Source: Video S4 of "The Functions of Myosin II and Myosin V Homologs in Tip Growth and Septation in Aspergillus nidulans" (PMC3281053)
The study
The authors delete the myosin II gene (myoB) and the myosin V gene (myoE) of the filamentous fungus Aspergillus nidulans, tag their products with fluorescent proteins, and film living hyphae to learn what each myosin does in growth and septation.

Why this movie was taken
It is the solvent-only control for a cytochalasin A experiment (the drug, which depolymerises filamentous actin, is used in the companion Video S5). A living hypha expresses MyoE-GFP (myosin V fused to GFP, shown as white on black; the only copy of the gene, under its own promoter). DMSO alone is added during filming; the frame at which it is added is not stated. Single panel; each frame is a projection of a Z-series stack. Stacks are 2 min apart, except for one interval of 3 min 29 s when DMSO was added; total 39 min 29 s (20 frames). No clock or scale bar is printed. Adding liquid can shift the whole specimen in the field, so such displacement is not necessarily growth.

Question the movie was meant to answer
Where is MyoE-GFP in the hypha, and does its distribution change or not after solvent alone is added?

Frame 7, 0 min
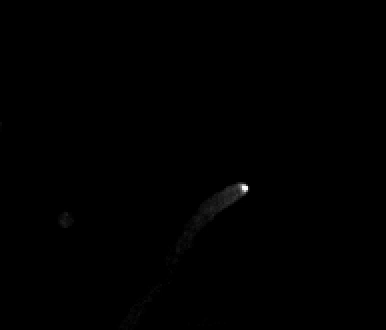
The hypha is a polarised tube that extends only at its tip, where secretory vesicles deliver membrane and wall-building enzymes. In filamentous fungi generally, microtubule motors carry vesicles over long distances, vesicles gather near the apex in a cluster called the Spitzenkörper, and myosin V is thought to move or hold them along actin filaments over the last stretch.

MyoE, the only myosin V in this species (PMC3237463), is packed into one compact spot at the extreme apex, as expected if the motor sits with the apical vesicle cluster, though no vesicle or actin marker is present. A much weaker, diffuse pool, probably motor not bound at the tip, fills the cytoplasm behind and fades rearward, with a MyoE-poor gap about seven hyphal widths back. The spot is saturated, so modest changes could go unseen.

DMSO has very probably just been added. Six earlier stacks show the hypha already growing, about one-third of its width per two minutes, with the same focus and gap. Just before this stack the whole specimen jumps about seven hyphal widths, at the same stack number at which the companion movie received its drug. Across the jump the focus loses roughly a third of its recorded signal but stays compact. The rear cytoplasm dims too, so a change of depth is likelier than dispersal, although the cytoplasm just behind the tip is slightly brighter and a brief partial release cannot be excluded. Stacks from here are two minutes apart, so the labels overstate elapsed time.

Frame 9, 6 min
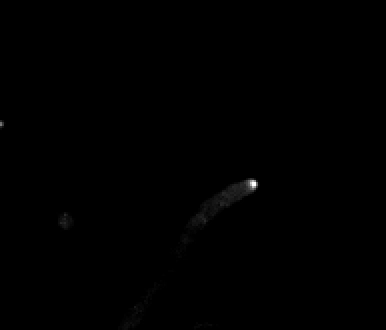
The hypha is extending at its tip, and MyoE moves forward with it. The apex advances along its own axis by about two-thirds of a hyphal width, while the separate faint round body nearby stays put, so this is growth and not a shift of the specimen. It continues through both halves of the interval, which is four minutes of real time, at the same pace as before the specimen jumped.

MyoE-GFP remains a single compact focus at the advancing apex. Its edge looks slightly softer, but that could be a small focus change. To stay there, the motor must be carried with the apical vesicle cluster or continually recaptured on actin at the new tip; this movie cannot separate the two. The cytoplasmic pool still fills the tube just behind the focus, with a brighter MyoE speck a few hyphal widths back.

A second bright spot strengthens at the edge of the field, probably the MyoE-loaded tip of another hypha growing into view.

This is probably the first four minutes in solvent. In the companion movie the focus is already gone one stack after the first cytochalasin A image, so the intact focus and unslowed growth here contrast clearly with the drug response.

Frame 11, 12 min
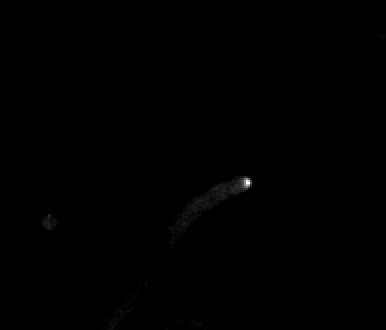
The hypha keeps extending and MyoE stays at its growing apex, even though the specimen is now sliding in the field. The tip seems to move backward, but the round body and the rear of the hypha shift the same way and further. Measured against that body, the apex has advanced by about two-thirds of a hyphal width, as much as in the previous interval and about equally in both halves, so secretion-driven growth has probably not paused.

MyoE-GFP remains one compact cap at the extreme apex, with no new patches along the cortex. Its core looks slightly less bright and the cytoplasm just behind it dims as well. Motor released from the tip should brighten that cytoplasm, as it does in the companion movie just after cytochalasin A, so a change of depth or bleaching is the better explanation.

The neighbouring spot has left view, as the shift would predict, so its loss says nothing about MyoE there. This gradual slide, about one hyphal width, is much smaller than the sudden jump before 0 min and is probably the specimen settling after liquid was added.

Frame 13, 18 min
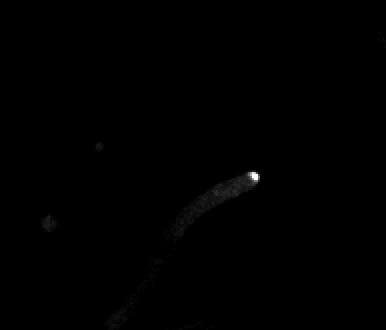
The hypha keeps extending, and MyoE remains gathered at the advancing apex. The tip moves forward by about two-thirds of a hyphal width, at a similar pace in both halves of the interval, while the round body stays almost still. The sliding of the specimen has therefore largely stopped, and secretion-driven growth can be read more directly.

The MyoE focus is brighter and broader than at 12 min, and the cytoplasm behind it is brighter too. The hypha probably lies better within the imaged depth, since a second faint body has also appeared outside it. This recovery argues against bleaching as the main cause of the earlier dimming, and a real rise in apical MyoE cannot be inferred. A bright MyoE speck stands out in the cytoplasm at 15 min and is gone from that place by 18 min, as mobile motor would be.

By 18 min the focus leans toward one flank of the apex, and its own path already swings about 20° that way although the shaft behind is still nearly straight. In other filamentous fungi, an off-centre Spitzenkörper can precede a turn by redirecting vesicle delivery; here a slight tilt of the tip could look the same. MyoE shows no sign of dispersing.

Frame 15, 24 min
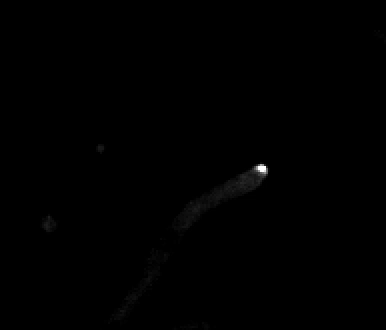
The growing apex turns toward the flank where MyoE was gathered at 18 min. The tip extends by about two-thirds of a hyphal width, already some 20° off the old axis in the first half and about 30° off it in the second, leaving a curved end on a shaft that keeps nearly the same course. The round bodies barely move, so this is new growth rather than a shift of the specimen.

The off-centre focus was therefore seen before the bend in the wall, but the focus had begun to veer within a stack or two of the redirected growth, so the lead is short. Probably the displaced MyoE and its vesicles bias secretion toward one side, so new wall is added there. A single turn cannot show that MyoE steers: in Candida the Spitzenkörper often follows bends yet does not reliably predict growth direction and may lag behind other cues (PMC4371639).

MyoE-GFP stays in one bright apical focus, still offset toward the inside of the bend, and the cytoplasmic pool remains diffuse. The focus has regained most of its brightness from before the specimen jumped. Reorienting growth has not scattered the motor, and solvent has stopped neither extension nor turning.

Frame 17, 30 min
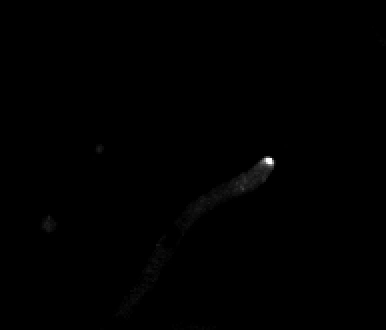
The hypha keeps to its new course, adding wall at the turned apex by about two-thirds of a hyphal width, about equally in both halves of the interval. The round bodies hardly move, so this is growth. The bend is left behind in the shaft, as expected if only the apex still expands and older wall is fixed. MyoE-GFP stays in one compact focus at the apex, now perhaps slightly closer to the new axis, though some lean toward the inner flank remains. The turn therefore looks like a lasting redirection of secretion rather than a brief wobble.

By 30 min a few faint MyoE specks stand out in the cytoplasm near the start of the bend. Similar specks were present before solvent and again at 6 and 15 min, so they are part of the normal distribution and not a sign of dispersal. The companion high-speed movie of MyoE-GFP shows small spots moving toward and away from the tip, perhaps motor on vesicles; at this sampling they cannot be tracked.

Farther back, MyoE signal resumes behind a dark gap, which has kept nearly the same distance behind the tip since before solvent. That favours a large vacuole or nucleus excluding the motor over a stretch of hypha lying outside the imaged depth.

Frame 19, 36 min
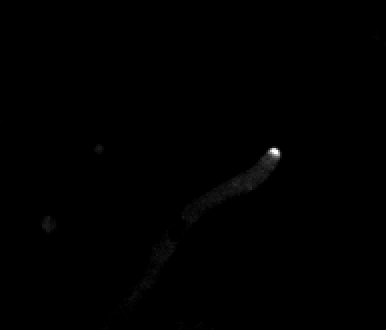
The hypha extends further along its turned course by about two-thirds of a hyphal width, bending slightly more toward the same flank, while the round bodies stay still. Polarised secretion therefore continues.

MyoE-GFP now forms a compact cap lying more squarely across the apical dome. The motor has probably realigned with the new growth axis, although a slight change of tilt could look similar. The specks seen at 30 min are gone at 33 min and a fainter one lies near the bend at 36 min, consistent with mobile motor or noise.

The MyoE-poor gap behind the bend moves forward roughly as far as the tip, and a faint strip of signal along one flank passes it at times. This again weakens the explanation that the hypha leaves the imaged depth there. More likely a nucleus or vacuole excludes MyoE and advances with the cytoplasm, as organelles commonly do in growing hyphae.

Some 24 minutes of real time after the first stack in solvent, apical MyoE shows no lasting loss and growth no arrest, as expected if solvent alone is harmless.

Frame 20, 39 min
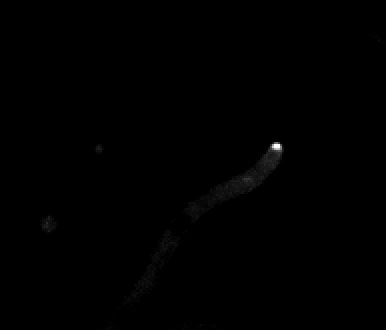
The hypha is still growing when the movie ends, with MyoE held at its apex. The tip advances by about one-third of a hyphal width in this single two-minute step, the same pace as before solvent, and curves further toward the same flank while the round bodies stay still. MyoE-GFP forms one compact cap across the dome, so the motor keeps its place as the growth axis turns.

The MyoE-poor gap again moves forward about as far as the tip, supporting an excluded organelle carried with the cytoplasm. A faint, elongated MyoE patch near the bend may be motor on a moving vesicle or cluster, but it cannot be linked to earlier specks.

The hypha has now been in solvent for about 26 minutes after the first stack that followed the jump, without lasting dispersal of MyoE or arrested growth. In the companion movie, cytochalasin A dispersed the focus within two stacks. Solvent is therefore very unlikely to explain that loss, which fits actin dependence: latrunculin A also diminishes myosin V at tips of this species (PMC3237463). Saturation could still hide modest changes.

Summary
The hypha extends only at its apex, where delivered vesicles add membrane and wall. MyoE, the myosin V, probably moves or holds those vesicles on actin there, though neither vesicles nor actin is labelled.

Six stacks precede the one labelled 0 min. In them the hypha grows about one-third of its width per two minutes, with MyoE-GFP in one compact apical focus and a weak diffuse pool behind. The specimen then jumps about seven hyphal widths, very probably as DMSO is added. The focus is about a third dimmer at 0 min, dimmest around 9 to 12 min, and largely recovered by 24 min, probably because depth changed. Against a stationary round body the tip advances about four hyphal widths by the end at its earlier pace, including while the specimen slides between 6 and 12 min. Stacks are two minutes apart, so this took about 26 minutes, not the 39 labelled.

At 18 min MyoE leans toward one flank, and by 24 min the apex has turned that way. Growth keeps the new course at 30 min and curves further through 39 min, while the focus re-forms as a cap squarely across the dome by 36 min. The bend stays behind in the shaft, as expected if older wall is fixed.

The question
MyoE-GFP sits mainly in one compact focus at the growing apex, with a faint cytoplasmic pool containing occasional specks. This distribution is the same before and after solvent, and growth is not slowed. By contrast, in the companion movie cytochalasin A abolished the focus within two stacks. Solvent therefore does not explain the dispersal.

Limits remain. No frame marks the addition; the jump and the companion movie place it. Because the cytoplasm just behind the tip brightened slightly as the focus dimmed, a brief partial release cannot be excluded. Saturation could hide modest losses, two-minute sampling could miss brief ones, and this is a single hypha.

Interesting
MyoE leans to one flank at 18 min, before the bend seen at 24 min, reversing the hypha's earlier curvature. The focus's path had already begun to veer, so any lead is only a stack or two. Displaced MyoE and vesicles may bias secretion, or MyoE may follow a polarity site; in Candida the Spitzenkörper does not reliably predict direction (PMC4371639). The order is moderately certain, the cause is not. Test: image MyoE with a vesicle or polarity marker every few seconds through many turns.

A MyoE-poor gap stays about seven hyphal widths behind the tip from before solvent to the end. It may be a nucleus or vacuole kept at a set distance. I am confident of the movement, not the identity. Test: add nuclear and vacuolar markers, then depolymerise microtubules.

MyoE specks appear before solvent and again at 6, 15 and 30 min, with an elongated patch at 39 min. They may be motor on vesicles, as the high-speed movie of MyoE spots suggests, but here noise is possible and my confidence is low. Test: fast single-plane imaging with a vesicle marker, with and without cytochalasin A.

